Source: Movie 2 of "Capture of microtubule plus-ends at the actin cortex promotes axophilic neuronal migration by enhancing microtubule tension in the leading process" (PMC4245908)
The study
The authors film GnRH neurons, which migrate along olfactory sensory axons, in nasal explants from E11.5 embryos (species not named in the text; presumably mouse). They ask how microtubules in the leading process behave relative to the cell body, and whether calcium release and cortical actin flow matter.

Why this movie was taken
It compares one cell before and after 2-APB (75 µM in the methods), used to block calcium release through IP3 receptors. The first segment is control; the second is labelled "+2-APB". Microtubules are stained with TubulinTracker Green and shown in pseudocolour. Nearby axons can also carry signal. Added arrows track microtubule bundles; what each arrow colour means is not stated. An overlay shows the cell border. Per the methods, frames are flattened 6 µm spinning-disk confocal z-stacks (60× objective), one every 30 s, sessions up to 20 min. The movie has repeated frames, no known clock, and no stated scale.

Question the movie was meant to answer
How do leading process microtubules and the cell body move in this neuron, and does either movement differ when 2-APB is present?

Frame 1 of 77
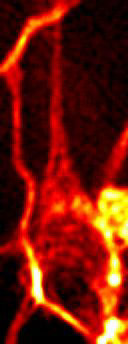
This GnRH neuron is polarised for migration: microtubules splay around the front of its cell body, gather into a cone, and run on as thin bundles through one long leading process. TubulinTracker labels the bundles continuously from the soma up to where the process meets or crosses a much brighter neurite, probably an axon. The dim, mottled rear of the soma is probably the nucleus, which excludes microtubules. The brighter patches just ahead of it could be dense perinuclear microtubules, perhaps near the centrosome, although a flattened stack can also add signal from overlapping neighbours. The intense strands flanking the soma are probably axons of the kind these neurons migrate along, with tightly packed microtubules, and the bright mass beside it may be another cell.

In migrating neurons generally, the leading process grips its substrate while actomyosin and microtubule motors bring the nucleus and soma forward. Calcium released through IP3 receptors can regulate actin contractility and flow, and might thereby move the microtubule network as well. Blocking it with 2-APB, which also affects other calcium channels, will test whether bundles and soma depend on that release.

For now the cell is in its control state, with its architecture intact. One frame cannot tell whether soma or microtubules are moving.

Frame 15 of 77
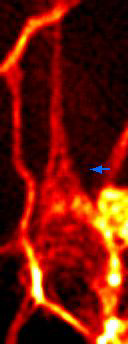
The neuron shows no movement yet: microtubule bundles, perinuclear patches and even the finest soma texture are unchanged. Live microtubules would normally shift a little between time points, so this is most likely one held time point being annotated and says nothing about whether the cell is paused.

The annotation does clarify the anatomy. The authors' border makes soma and leading process one continuous cell, and a filled shape, presumably the nucleus, covers the dim rear region. That supports microtubule exclusion there and puts the brighter patches in the cytoplasm just ahead of the nucleus, where a centrosome could sit, though none is resolved. The border also encloses most of the bright strand beside the nucleus on the side of the neighbouring mass, so my calling both flanking strands axons was too confident; that one could be the cell's own microtubules or an overlapping neurite.

The arrow marks where splayed bundles converge into the leading process, probably a reference for following their later movement relative to the soma.

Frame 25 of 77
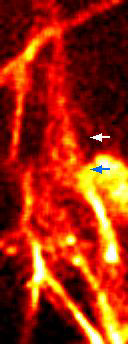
The neuron's front microtubule network is advancing into the leading process, and the soma is starting to follow. The authors' moving arrow tracks the convergence of splayed bundles forward by about a third of a nuclear length, fastest late in the interval. The bright rod flanking the nucleus, inside the authors' cell border, barely moves at first and then advances by about a quarter of a nuclear length. The bundles therefore seem to move before the cell body. The nucleus itself is veiled by overlapping signal, and the rod's front end now touches the neighbouring mass, which also moves forward, so the lag is suggestive only.

Simple drift does not explain this. The crossing neurite is drawn toward the soma by about a sixth of a nuclear length, mostly before the rod sets off, and then nearly holds. Two bright puncta overlying the nuclear region, one at the tip of a thin fibre and probably belonging to a neighbouring neurite, slip only slightly back. Traction by the leading process could draw neurite and soma together, with actin flow or motors carrying the microtubules forward, but neighbouring cells could also deform the tissue. The flanking axon's new gap may be slack bending out of the stack rather than a break.

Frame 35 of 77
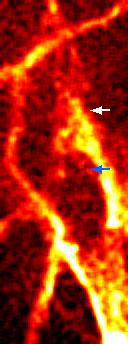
The neuron is now carrying its nucleus forward together with the advancing microtubule network. The nucleus reappears abruptly as a microtubule-poor oval when the signal veiling it leaves the stack, so that step is not movement. From then on its front advances steadily, by about a quarter of a nuclear length. The puncta that overlay it earlier end up behind it, so the nucleus has moved past its surroundings, which close in behind.

The marked convergence keeps moving into the leading process, but more slowly than before, and covers nearly the same distance as the nuclear front. The microtubules ahead of the nucleus form a dense wedge whose tip and base travel together, so the network is mostly carried along with the nucleus rather than lastingly shortened. A coupled advance of this kind fits bundles that are mechanically linked to the nucleus, whether dynein or actomyosin supplies the force; tubulin label alone cannot distinguish them. The process ahead is fainter and splits into thin strands, and the stretch of process between soma and crossing neurite is shorter.

The flanking axon is continuous again but bowed, which supports slack rather than a break, and its fork swings in behind the soma.

The rod beside the nucleus stays continuous with the wedge and advances with the nucleus as the neighbouring mass separates, so it is probably this cell's own perinuclear bundle.

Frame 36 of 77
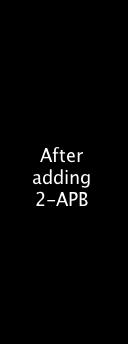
The neuron is out of view here: a title card marks the switch to 2-APB, so nothing can be read about its response yet. It was last seen with its nucleus and dense microtubule wedge moving forward together, and that is the control behaviour to compare against.

If IP3 receptor calcium release sustains this advance, probably through actomyosin contractility or cortical actin flow, both wedge and nucleus should slow under the drug. If only one slows, their movements can be uncoupled. Continued advance of both would argue that this release is not needed over these minutes, provided the drug worked.

The time hidden by the card is unknown, so any jump in position or shape across it cannot be dated or assigned to 2-APB; the first treated frame has to serve as a new baseline. Migrating neurons often pause spontaneously. 2-APB also acts on TRP channels, and at 30 µM or more it blocks store-operated calcium entry independently of IP3 receptors [PMC7460636], so at the 75 µM given in the methods a stall in one cell would be suggestive rather than decisive.

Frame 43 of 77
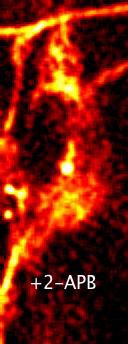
Under 2-APB the neuron still has a polarised microtubule network: a dense cap sits at the front of a microtubule-poor oval, probably the nucleus, and narrows into strands reaching the bright crossing neurite. The drug has therefore not grossly dismantled the microtubules by this point, as expected if its main target is calcium release rather than tubulin.

The cap is short, with little leading process visible before the crossing neurite. That fits further advance of the soma toward this neurite, as in control, but the unknown gap means it cannot be dated or credited to 2-APB. Grainier signal may reflect dye fading or rescaled contrast rather than microtubule loss.

A short rod ending in a bright spot lies beside the oval's rear, perhaps the earlier perinuclear bundle, though its identity is uncertain without the cell border. This is the treated baseline; whether the cap and nucleus have stalled cannot yet be judged.

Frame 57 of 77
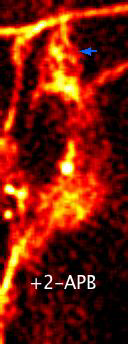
The neuron gives no evidence yet of stalling under 2-APB: its microtubule cap, the strands ahead of it and even the faint texture over the nucleus are unchanged, so this is almost certainly one held time point again, as at the start of the control segment.

The temporary outline settles some anatomy. The authors place an elongated nucleus in the microtubule-poor oval, directly behind the dense cap, so the network still sits between nucleus and leading process, where it could transmit pulling forces. They include the rod and bright spot in this cell, which favours a perinuclear bundle, though overlap in the flattened stack remains possible. Most of the diffuse signal behind falls outside, so it probably belongs to a neighbour or axons. The outline stays open at the crossing neurite, suggesting that the process continues past it.

The arrow marks the narrowing strands ahead of the cap, probably the reference for judging microtubule movement under the drug.

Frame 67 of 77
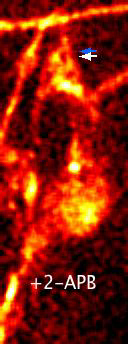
Under 2-APB, the neuron no longer advances its microtubules or nucleus as it did in control. The marked bundles slip slowly back toward the soma by about a twentieth of a nuclear length, whereas over as many time points in control they first moved forward about six times as far. The dense cap and the rod's bright spot make almost no forward progress and shift only a little sideways. The network is losing its forward drive without being dismantled, as expected if IP3 receptor calcium release supports actin flow or contractility that tows microtubules. A spontaneous pause or off-target 2-APB effects remain possible.

The cap is also starting to flatten across the front of the nucleus, and the strands ahead of it are already fading while the crossing neurite stays about as bright. Some leading-process microtubules may therefore be shortening or leaving the stack as well as slipping. Faint strands trailing from the cap lengthen along the nuclear flanks, perhaps microtubules caging the nucleus, although bundles moving into the stack would look similar.

The surroundings are still active: the flanking axon straightens as its fork slides along the crossing neurite toward the leading process, and the diffuse mass behind the nucleus rounds up. That argues against general paralysis of the tissue, and local deformation could explain some of the small backward slip.

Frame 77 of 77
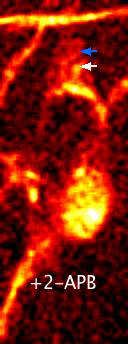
Under 2-APB, the neuron's leading-process microtubules keep slipping back toward the soma, then level off near the end, where the moving arrow stops about a sixth of a nuclear length behind its starting point. The cap and front of the nucleus shift back much less, so the bundles are settling onto a nearly stationary nucleus. The cap flattens further into a crescent that extends along one nuclear flank, where it meets a side neurite whose contact has slid rearward, so overlap with or pull by that neurite could contribute to the shape. The strands ahead keep fading and lose clear continuity with the crossing neurite. General bleaching is unlikely, since that neurite holds its signal and the mass behind brightens, but strands may have disassembled or left the stack.

This reverses the control advance, though over only about a quarter of the distance, as expected if IP3 receptor calcium release drives the actin flow that pulls microtubules, and through them the nucleus, forward. Actin and calcium are not labelled, though, and with one cell a spontaneous retraction or off-target drug effect remains possible.

The rod fades and its bright spot merges with the rounding neighbour's edge, so my assignment of them to this neuron is less secure.

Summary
A migrating GnRH neuron extends a leading process whose microtubules probably link it mechanically to the nucleus and soma; actin flow and motors probably supply the pull. In other neurons, myosin II-powered actin flow in the direction of migration is needed to move the centrosome and then the soma [PMC4289176]. No clock is available, so times are frame numbers. At frame 1 the TubulinTracker-labelled bundles splay around the front of a microtubule-poor nucleus and converge into a long process. After a held image (through frame 15), the convergence moves into the process, fastest around frames 22-25, while the rod beside the nucleus barely moves until about frame 21 and then follows. From frame 26, when the nucleus is seen clearly again, to frame 35, nucleus and microtubule wedge advance together at nearly the same rate. The card at frames 36-42 hides an unknown interval. Under 2-APB the neuron keeps a polarised microtubule cap, shown as one held image in frames 43-57. The marked bundles then slip toward the soma by frame 67 and further by about frame 74, while the nucleus stays nearly stationary, the cap flattens into a crescent and the strands ahead fade throughout.

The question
The movie answers this largely for one cell. In control (frames 15-35), leading-process microtubules and soma both advance by about 0.6 of a nuclear length; the microtubules appear to start first, but the nucleus is veiled then, so the lead is only suggestive. Under 2-APB (frames 57-77, the same number of time points), both differ: the microtubules move back about a sixth of a nuclear length, and the nuclear front stops or retreats slightly. If every image is one 30 s acquisition, each sequence lasts about 10 minutes. This fits IP3 receptor calcium release supporting the forward pull. It does not establish the cause, because this is one cell with an undated gap and no washout or vehicle control, a spontaneous pause is possible, neither calcium nor actin is labelled, and 2-APB at this dose should also block store-operated entry [PMC7460636]. Absolute speeds cannot be measured without scale or clock.

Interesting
First, microtubule-to-nucleus spacing behaves differently in the two segments. In control the marked bundles and nuclear front keep nearly the same separation from start to end, as if coupled; under 2-APB the separation shrinks by about a third because the bundles come back to a stalled nucleus. The measurements are fairly certain apart from frames 16-25, where the nucleus is veiled; coupling by dynein or actomyosin is a guess. Nuclear and centrosome markers with dynein or myosin II inhibition would test it.

Second, under 2-APB the cap becomes a crescent along one nuclear flank while the strands ahead fade (frames 57-77). Retracting microtubules may be repacking into a perinuclear cage, depolymerising or leaving the stack, and a side neurite touching the crescent's end may contribute. I am moderately sure of the shape change; EB3 comets and unflattened stacks would separate these.

Third, the surroundings deform. In control the crossing neurite is drawn toward the soma mainly in frames 15-21, before the rod beside the nucleus sets off, which would suit a leading process pulling on its substrate. Under 2-APB an axon fork slides along this neurite while a neighbouring mass rounds up, so independent motility could also explain such shifts. The movements are clear, their cause is not; traction imaging with sparse labelling or single-cell ablation would help.

